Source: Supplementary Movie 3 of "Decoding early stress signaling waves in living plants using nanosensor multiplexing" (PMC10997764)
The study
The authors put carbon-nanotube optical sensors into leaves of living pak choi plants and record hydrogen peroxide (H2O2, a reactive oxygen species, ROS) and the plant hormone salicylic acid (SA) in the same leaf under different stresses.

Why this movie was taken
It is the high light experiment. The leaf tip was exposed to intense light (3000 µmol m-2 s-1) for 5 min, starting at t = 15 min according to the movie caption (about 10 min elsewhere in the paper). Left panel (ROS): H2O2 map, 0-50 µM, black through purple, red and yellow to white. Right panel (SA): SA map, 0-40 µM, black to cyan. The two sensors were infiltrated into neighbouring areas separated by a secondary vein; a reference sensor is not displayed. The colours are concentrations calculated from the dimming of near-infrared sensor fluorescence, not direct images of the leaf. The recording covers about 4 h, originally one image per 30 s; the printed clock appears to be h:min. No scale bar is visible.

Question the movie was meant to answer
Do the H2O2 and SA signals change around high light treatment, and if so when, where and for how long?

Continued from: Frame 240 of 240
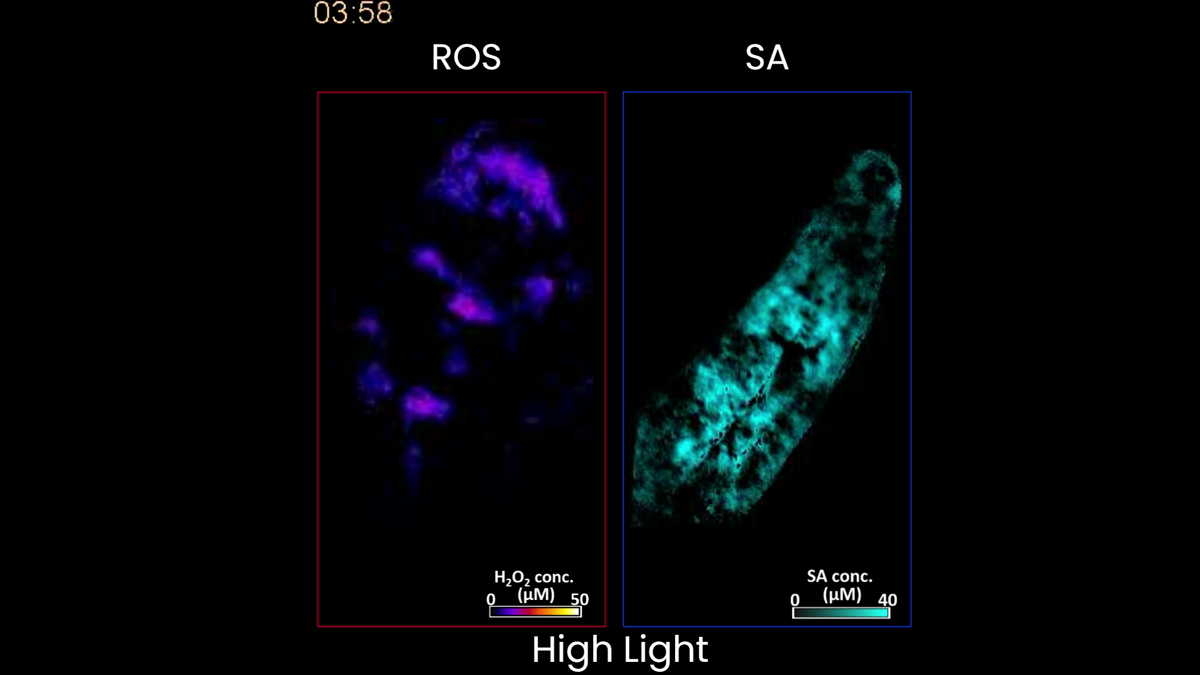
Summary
Under excess light, chloroplasts leak electrons to oxygen and form H2O2. In other plants, membrane NADPH oxidases can relay this signal, while peroxidases and catalase remove it. SA is made more slowly, from chorismate. In this leaf, H2O2 starts as faint patches at 0:10, builds clearly from 0:19 and reaches nearly 30 µM in small cores by 0:40, though one patch is already easing by 0:38. A step shared with SA at 0:41 adds roughly 6 µM almost everywhere, so the 35 µM peak just after it is exaggerated. Removal then dominates from about 0:44, with little H2O2 left by 1:08. A weaker, local second phase grows from about 1:44, peaks near 25 µM between about 2:08 and 2:25, then subsides; patches below about 15 µM remain at 3:58. SA is already faintly visible by 0:07, creeps to about 5 µM by 0:40, and rises gradually from about 1:00. Its brightest tissue climbs from about 15 to 25 µM between 1:11 and 2:43, without a plateau around 2:00, and the highest readings come near 3:20. Synthesis probably exceeded turnover for over two hours. Joint steps at 0:41, 1:11, 2:44 to 2:50, 3:17 and 3:29 mostly reflect sensor brightness or the reference reading.

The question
The movie answers this partly. Both signals change around the treatment, and in different ways. H2O2 rises in scattered patches, without a visible front from the tip, and its main transient lasts under an hour (frames 25 to 88), followed by the second phase (frames 103 to 158). SA rises most credibly from about 1:00, beside the vein and then toward both leaf ends, and persists to 3:58 (frames 61 to 240). Light as the cause remains unproven: onset is given as 10 or 15 min, SA signal precedes both and the first H2O2 spots precede 15 min, no untreated leaf is shown, and shared steps affect both maps (frames 43, 73, 172, 199 and 211). Minute-to-minute changes in the two maps are strongly correlated here (about 0.7 to 0.97 after 0:42), whereas the study's wounding, infection and heat recordings show no such consistent coupling, so this recording carries an unusually large common factor. Opposite trends, such as H2O2 falling while SA rises, are the safest evidence.

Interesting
The mesophyll raises H2O2 again about 85 minutes after the light. This could be lasting photodamage or SA weakening H2O2 scavenging. I am moderately confident in the rise, because its regions peak at different times and gain 10 µM or more, far beyond the shared change, but not in its cause. Repeating it with an NADPH oxidase inhibitor, or in SA-deficient plants, alongside chlorophyll fluorescence and the reference sensor, would help.

A few sites, including the arched band and central patch, keep H2O2 to the end as weaker tissue clears. They may be persistent sources, or areas of dense or incompletely reversing sensor. Confidence is low to moderate. Mapping sensor loading, adding catalase and staining independently for H2O2 would separate these.

SA spreads through lamina on both sides of the vein and outlasts the main H2O2 transient. This suggests widespread, lasting synthesis. Drift could mimic it, although unstressed pak choi leaves with the same kinds of sensor showed no significant change over 2 h in other work (PMC13725256). Confidence is moderate for the pattern, low for the cause. Measuring SA and its glucosides by mass spectrometry in leaf sectors over time, with untreated leaves, would test it.

